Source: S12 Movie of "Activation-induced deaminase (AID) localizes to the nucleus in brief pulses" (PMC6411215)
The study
The authors use time-lapse imaging of single living human cells to follow where activation-induced deaminase (AID) is over time. AID is an enzyme that deaminates DNA; it acts in the nucleus and can damage the genome, so its access to the nucleus must be controlled. They image fluorescently tagged AID, normal or mutant, in fibrosarcoma cells, B cells and transformed fibroblasts.

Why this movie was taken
It belongs to the part that looks at AID together with P53, a regulator of the response to DNA damage and other stresses. The cells are GM639, an SV40-transformed human fibroblast line, transfected with both AID-mCherry (red) and P53-GFP (green). No drug or damaging treatment is described. It is a single two-colour field, imaged on a DeltaVision microscope at 37°C and 5% CO2, one frame every 10 min for 24 h. No clock or scale bar is visible in the frames supplied.

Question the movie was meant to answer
How do the level and location of AID and P53 in individual cells behave over 24 h, and is there any relation between the two?

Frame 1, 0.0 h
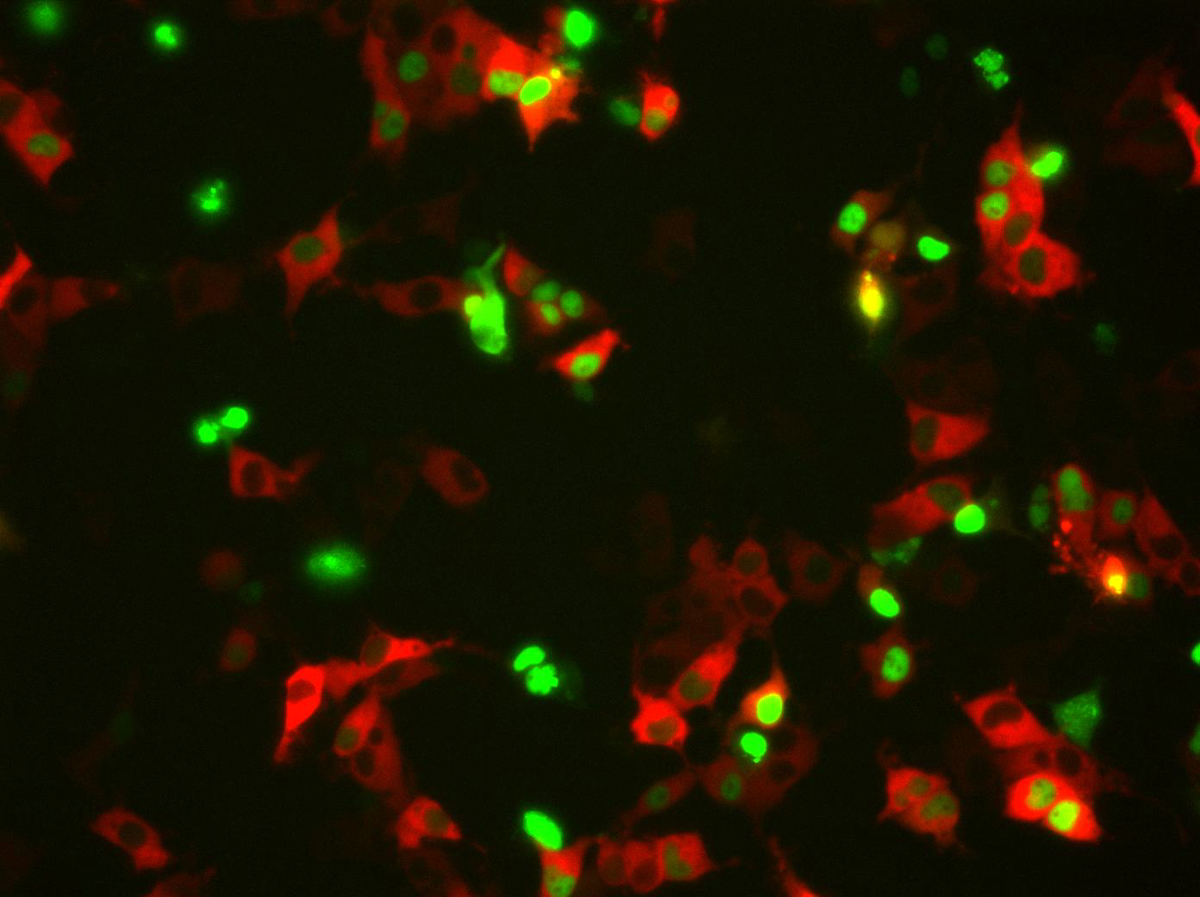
These human fibroblasts carry two tagged proteins that both act in the nucleus. AID, a small DNA deaminase, shuttles: in other work, import is countered by CRM1-dependent export, cytoplasmic retention and faster degradation in the nucleus, so little normally reaches the genome. P53 is a transcription factor, normally kept scarce by MDM2-driven degradation and stabilised by stress. In SV40-transformed cells, large T antigen binds and stabilises P53 and blunts its function, so a P53-GFP signal here need not mean damage. The movie asks whether the two proteins' levels and locations change together in single cells.

At the start, most AID-expressing cells hold AID-mCherry in the cytoplasm around a darker nucleus, as expected if export and retention dominate. P53-GFP fills the nuclei of many of these cells at modest levels, so nuclear P53 coexists with cytoplasmic AID. Expression varies widely, probably in part from uneven plasmid uptake. Several of the strongest P53 cells show little or no AID, and some have clumped, lobed nuclear signal suggestive of apoptosis; they may never have expressed AID or may have lost it. In a few compact cells the two signals overlap, which could mean nuclear AID or simply rounding and dying. One frame cannot separate these.

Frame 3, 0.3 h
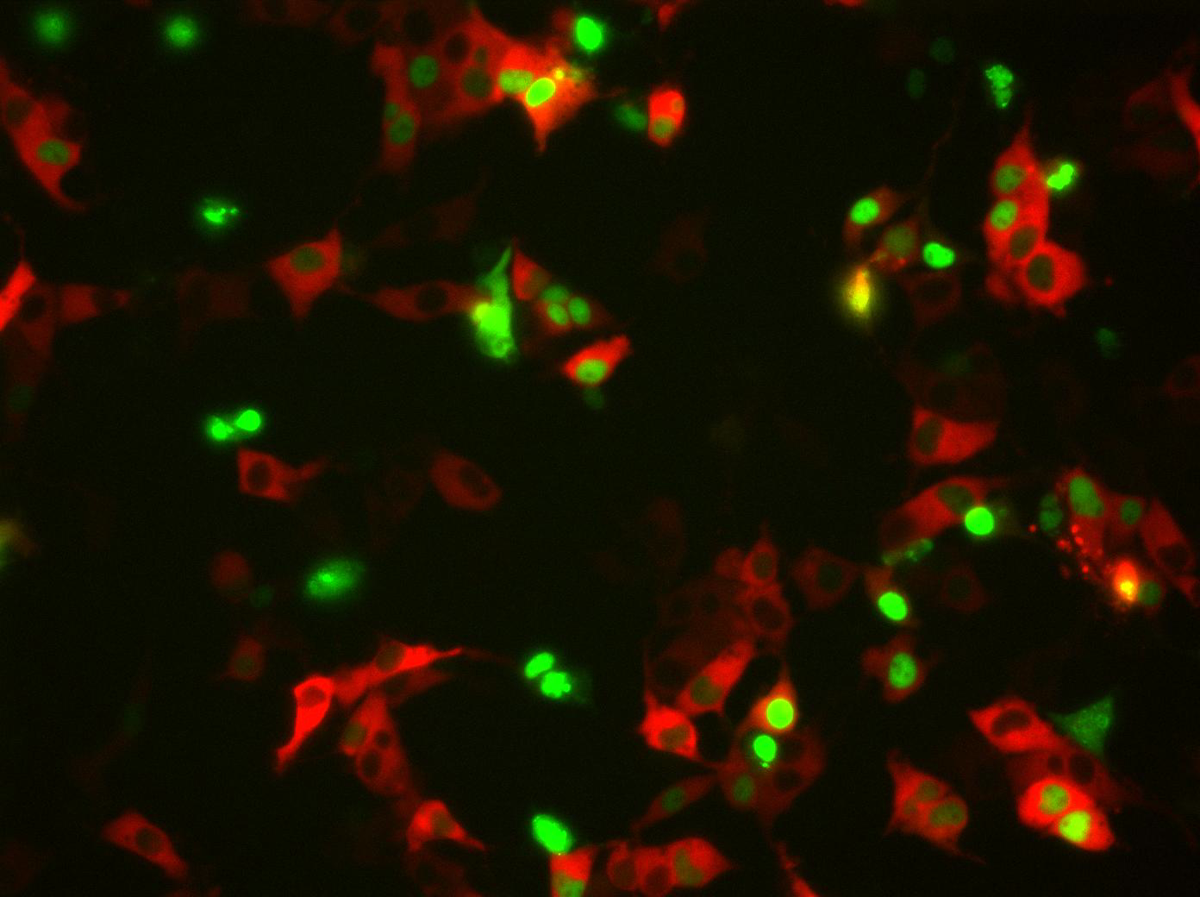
Over these 20 minutes most cells hold a steady state: AID-mCherry stays cytoplasmic around darker nuclei and P53-GFP stays nuclear, with no convincing change in either level. Because shuttling can be fast, an unchanging distribution probably reflects continuing import balanced by export and retention rather than immobile AID.

The changes are in compact, P53-bright cells. Beside the column of AID-expressing cells, one such cell with little AID goes from a smooth to a lobed P53 signal within the first 10 minutes and stays lobed. This fits nuclear condensation and fragmentation in apoptosis, though blebbing or rotation of a rounded cell could look similar. The compact cell with overlapping signals shifts relative to its neighbours and blurs, so it is probably rounded and loosely attached, and its dimming may be only focus. Just above it, a rounded cell changes more tellingly. AID-mCherry was as strong over its P53-containing nucleus as around it at 0.2 h, but falls to about 0.6 of the surrounding level by 0.3 h, while nuclear P53 stays level. Either AID has just left this nucleus, or the cell has settled so that cytoplasm no longer overlies it.

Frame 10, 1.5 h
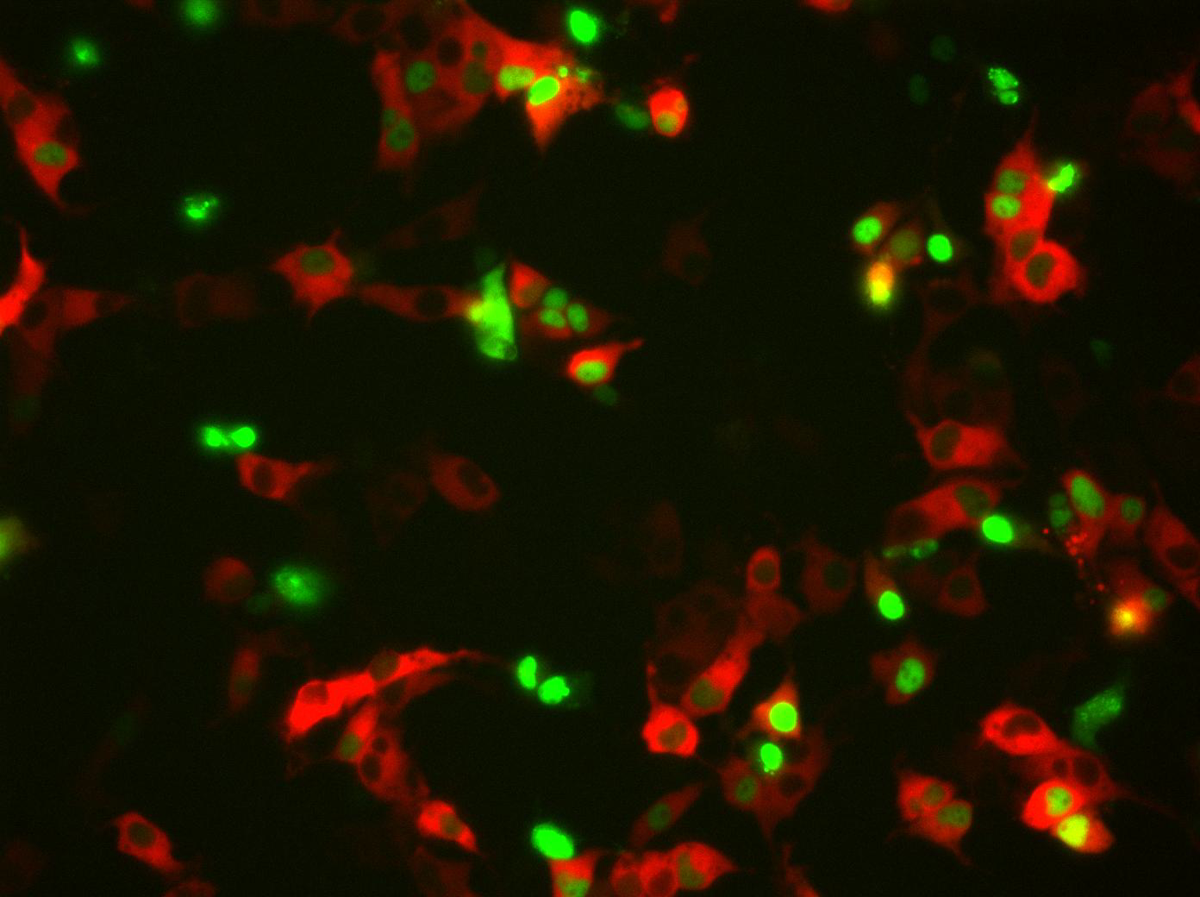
AID can briefly lose its cytoplasmic restriction in a cell that neither divides nor dies. In the lower-centre group, a spread, AID-positive cell without visible P53 has a dark nucleus until 0.8 h, but at 1.0 h AID-mCherry suddenly fills it, and no boundary is clear through 1.5 h. The cell does not round into a ball, so mitosis is unlikely; nuclear entry, envelope rupture or a thicker cell body are the alternatives. The rounded cell beside the small P53-bright cluster also loses its AID boundary again from about 1.0 h, with nuclear AID about equal to cytoplasmic AID, while P53-GFP stays in its nucleus. AID thus seems to overlap this nucleus intermittently without P53 moving, although focus could contribute. Most other cells still exclude AID, including those with clear nuclear P53.

The brighter double-positive cell below it resolves gradually into an AID-rich end and a P53-rich end, which supports rounding and stacked compartments. Near the AID-containing fragments, the other compact double-positive cell becomes broader and less intense around an off-centre core after 1.2 h, and is probably dying.

Farther toward the lower edge, a P53-positive cell with little AID retracts from a triangle to a narrow body. Its P53 appears to fill the cell, perhaps through overexpression.

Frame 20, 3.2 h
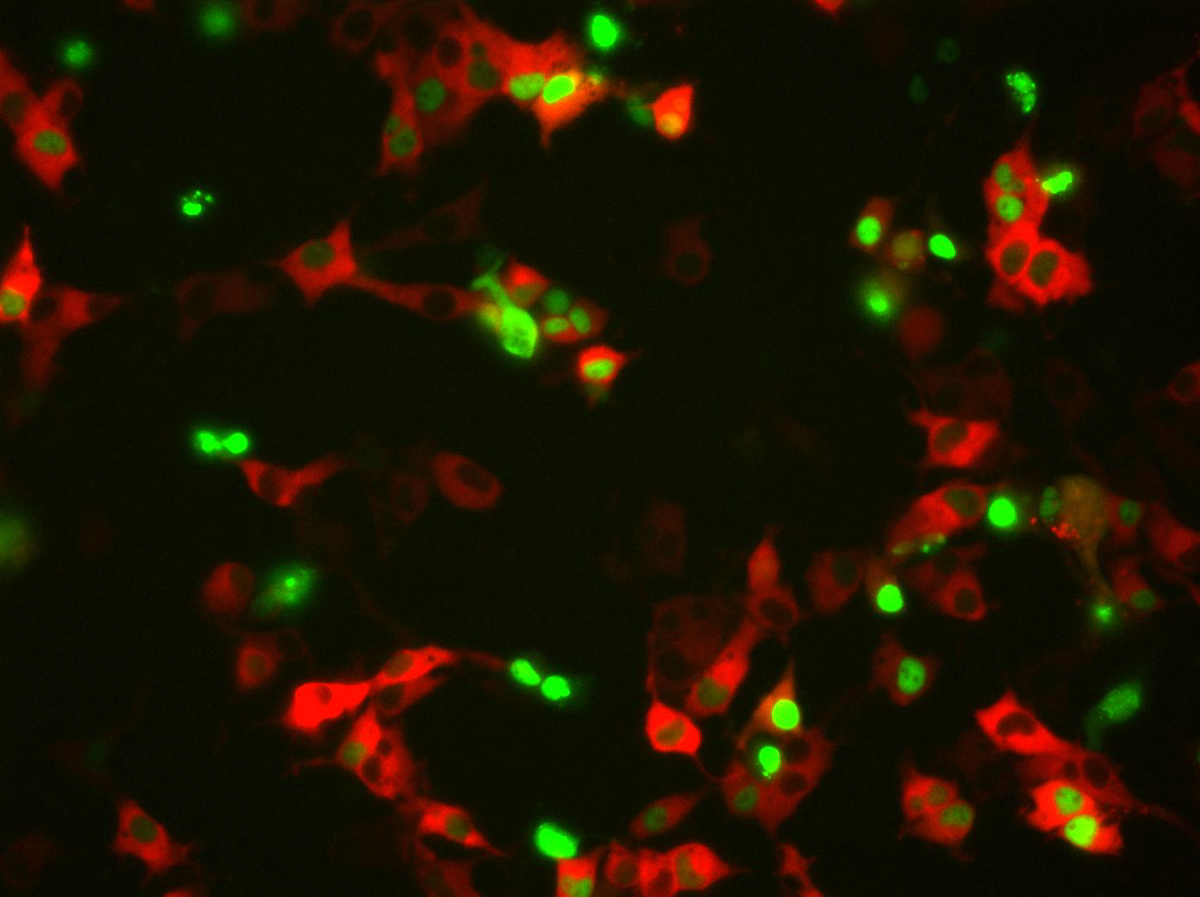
Two spread cells abruptly lose the AID nuclear boundary, in different ways. Beside the AID-containing fragments, P53-GFP is confined to a nucleus within AID-containing cytoplasm at 2.8 h; by 3.0 h both proteins fill the whole cell and a trailing process, and nuclear P53 has dropped to about 40%. The cell stays spread, so mitosis is unlikely. Exchange in both directions within 10 minutes fits rupture of the interphase nuclear envelope, which occurs transiently in other cultured cells [PMC8657813].

In the lower-centre group, a small spindle-shaped AID cell also fills its nucleus at 3.0 h: nuclear AID rises from roughly half the cytoplasmic level to equal it, and stays there at 3.2 h. Its faint P53-GFP remains nuclear, so a general envelope leak is less likely and brief AID accumulation, by faster import or reduced export, is plausible; cell thickening remains possible. Directly below it, the spread cell that lost its dark nucleus at 1.0 h has regained it, so that episode was reversible.

Two compact double-positive cells lose AID-mCherry, mostly between 1.5 and 2.3 h, while keeping a dim, blurred P53 core. Dying cells that leak soluble AID before chromatin-held P53 would explain this, and would produce P53-only remnants without P53 suppressing AID. A faint AID cell rounds up with no visible nucleus, possibly for mitosis.

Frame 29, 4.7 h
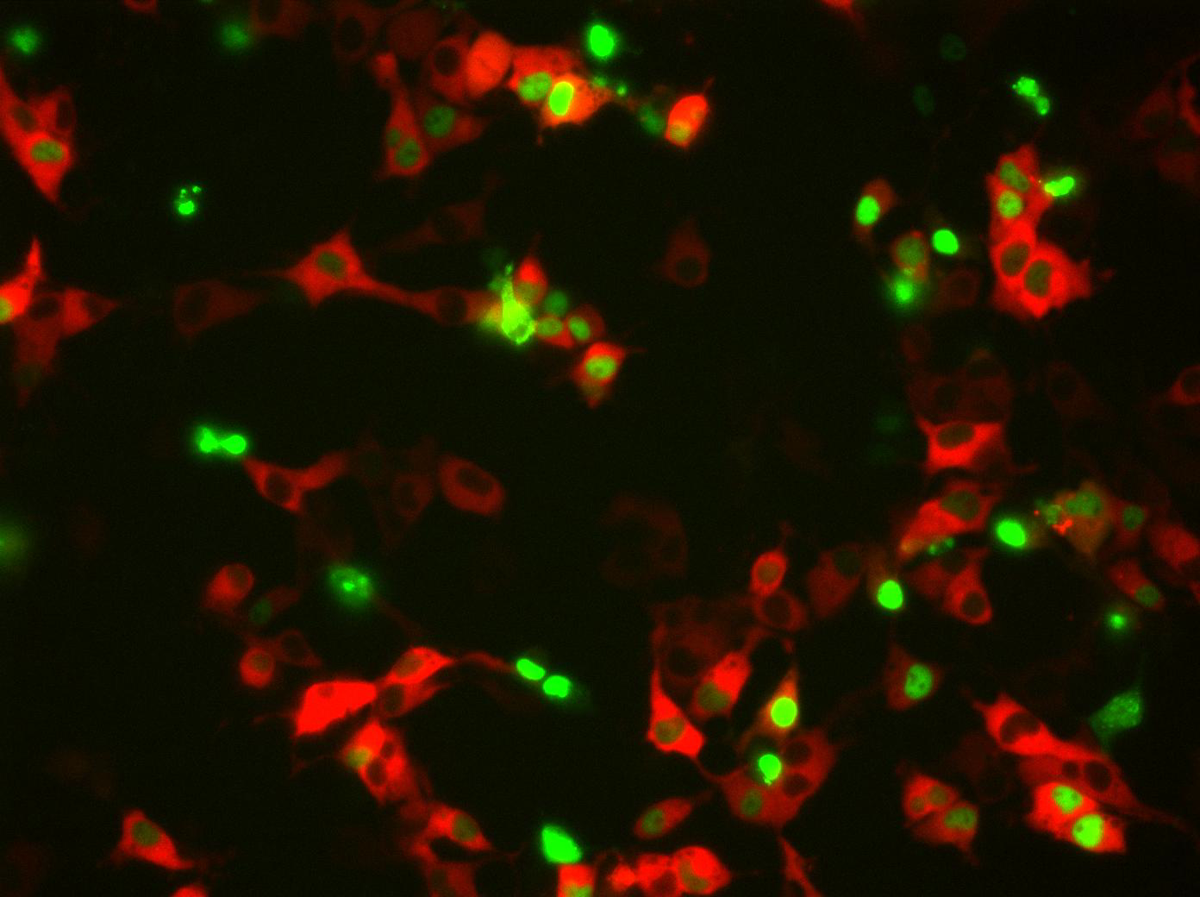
Both AID episodes that began at 3.0 h end within about half an hour without division. In the spindle-shaped cell, AID-mCherry is excluded again by 3.5 h, falling back to about 0.55 of the cytoplasmic level, and faint P53-GFP stays nuclear throughout. Beside the AID-containing fragments, the other cell restores AID exclusion by about 3.5 to 3.7 h, but its P53 stays spread through the cytoplasm and gathers in the nucleus only from about 4.0 h, nearly doubling there by 4.7 h. A resealed nucleus that must then re-import P53 fits this order; in lamin-deficient cells, nuclear signal recovers from rupture with half-times from about 13 minutes to over an hour [PMC4962089]. The rounded cell beside the P53-bright cluster also regains its AID boundary by 3.7 h.

Mitosis explains the faint AID cell that rounded earlier: it splits by 4.0 h into two bodies that spread and show darker centres by 4.7 h. In the upper cluster another AID-rich cell rounds and loses its nucleus, probably entering mitosis.

Near the right-hand AID cells, P53-GFP appears from about 3.8 h in two adjacent bodies with no visible AID, so P53 can rise without it. In the central cluster a P53-rich cell collapses by 4.0 h into a spiky body, consistent with death, while the P53-filled cell near the lower edge re-spreads into a fan.

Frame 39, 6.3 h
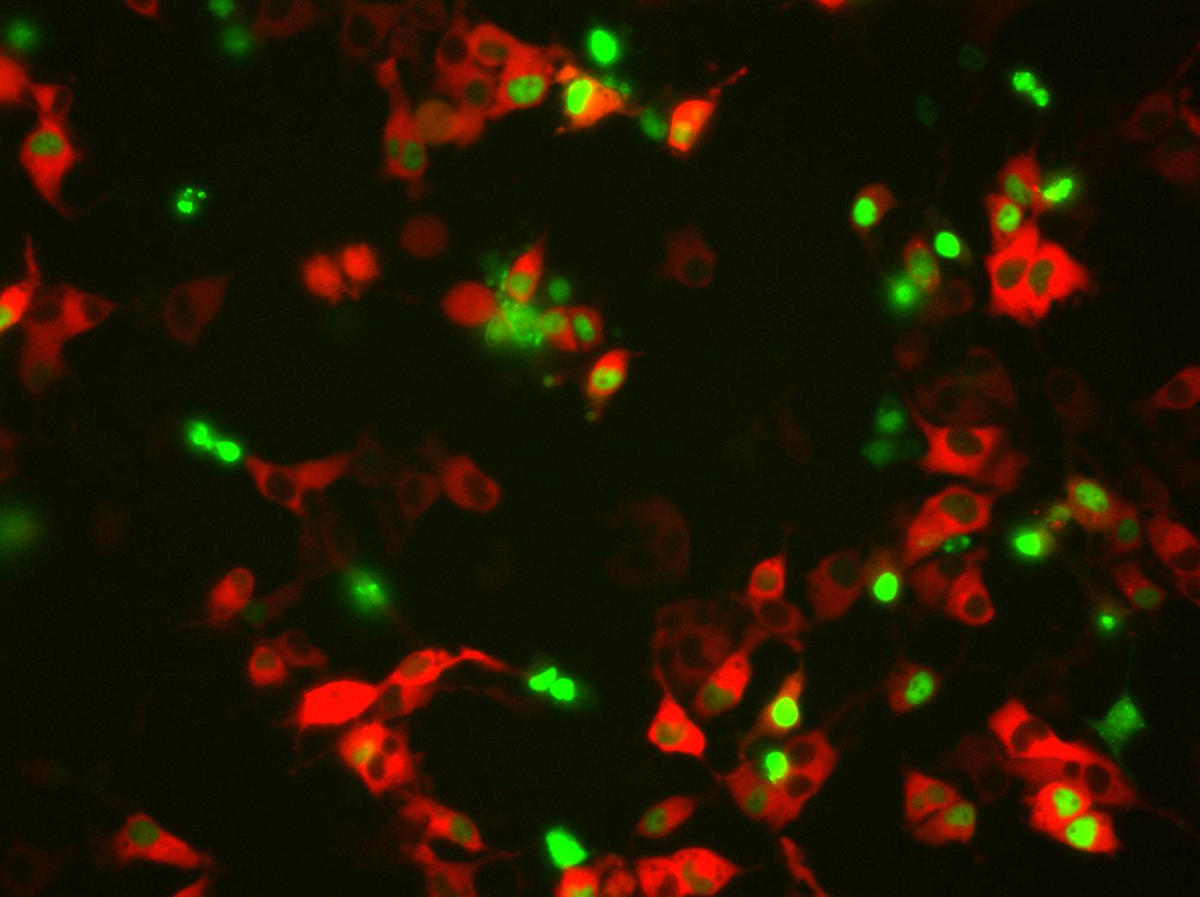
P53-GFP is accumulating in particular cells while mitosis opens the AID barrier in others. The two adjacent bodies in which P53 appeared near 3.8 h become about three times brighter between 4.7 and 6.3 h, in nuclei and cell bodies alike, and still show no AID. The cell beside the AID-containing fragments, which mixed both proteins at 3.0 h, concentrates P53 in its nucleus again and by 6.2 h exceeds its starting level, with AID excluded. P53 therefore rises with and without AID in the cell.

Left of the central cluster, a spread cell with faint nuclear P53 rounds up by 5.0 h, stays a nucleus-free ball through 6.0 h, and is two AID-containing bodies by 6.3 h. Its modest P53 did not block division, plausibly because large T antigen restrains P53. Its former neighbour rounds by 5.8 h and a fainter cell above by about 5.2 h; neither has divided.

In the upper cluster, the earlier ball divides near 5.3 h and its daughters soon exclude AID. Beside them, a P53-positive cell rounds by 5.8 h with both proteins mixed throughout, as expected from mitotic envelope breakdown. The collapsed P53-rich cell in the central cluster loses its overlapping AID signal, leaving dimmer, granular P53.

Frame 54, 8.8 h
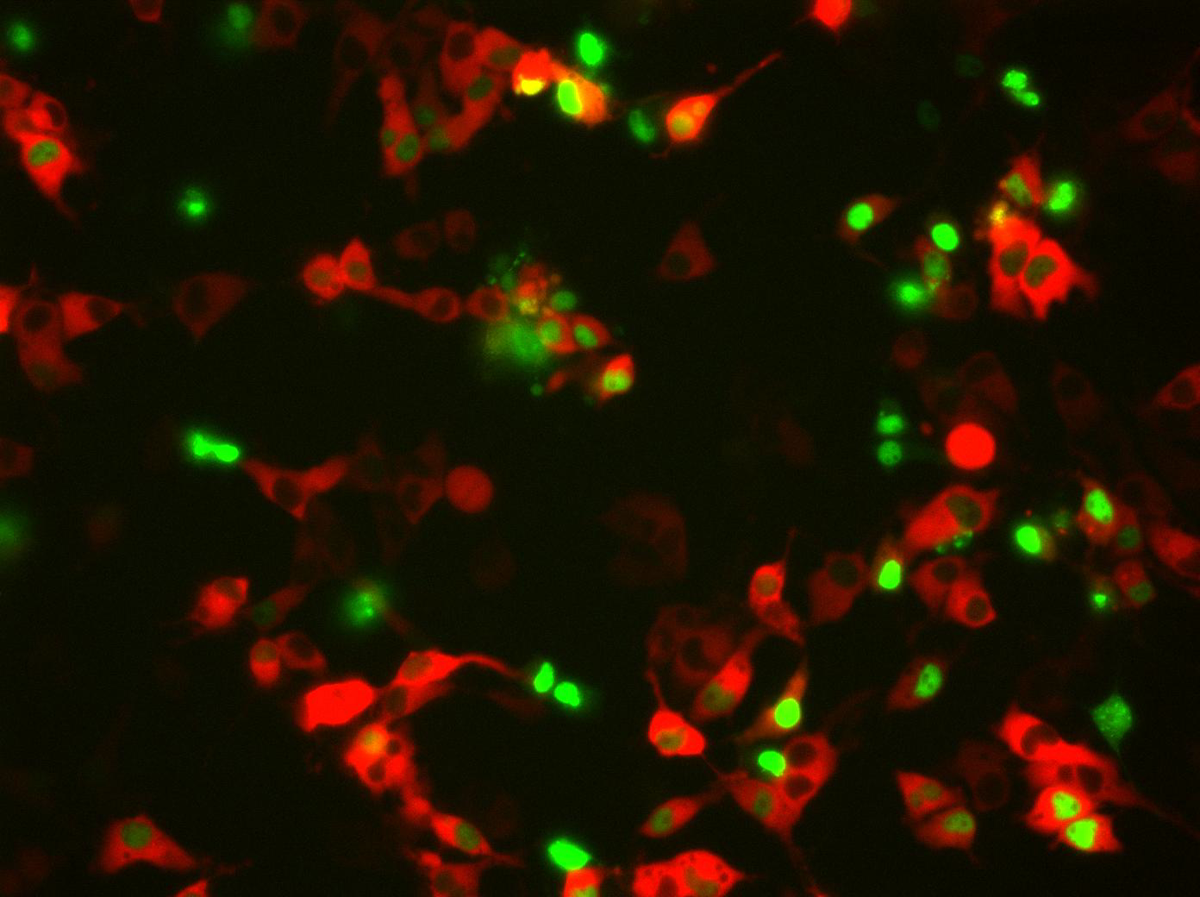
Division and death now both break the AID/P53 boundary, with different outcomes. Left of the central cluster, the faint ball has become two cells by 6.7 h and its stronger neighbour divides by 8.0 h. All four daughters, and the pair born at 6.3 h, show darker nuclei by 8.8 h, so rebuilt envelopes quickly restore AID exclusion. In the upper cluster, the P53-positive ball divides by about 7.0 h, and by 8.0 h P53-GFP is back in its daughters' nuclei: P53 at this level neither stops division nor brings AID in afterward. Two more AID cells, one beside the paired P53-only nuclei, keep dark nuclei until about 7.3 h, then round by 7.7 h and remain undivided, probably in mitosis.

Three cells with nuclear P53 and cytoplasmic AID instead collapse: in the upper and right clusters between 7.2 and 7.7 h, and in the central cluster by 8.3 h. Their signals merge in compact, irregular bodies; the right and central cells fragment, consistent with apoptosis. AID kept its cytoplasmic pattern until collapse, so mixing probably follows cell breakdown. P53 or AID toxicity could contribute, but neighbours carrying both survive. The paired P53-only cells and the cell that had mixed at 3.0 h keep gaining nuclear P53 without collapsing.

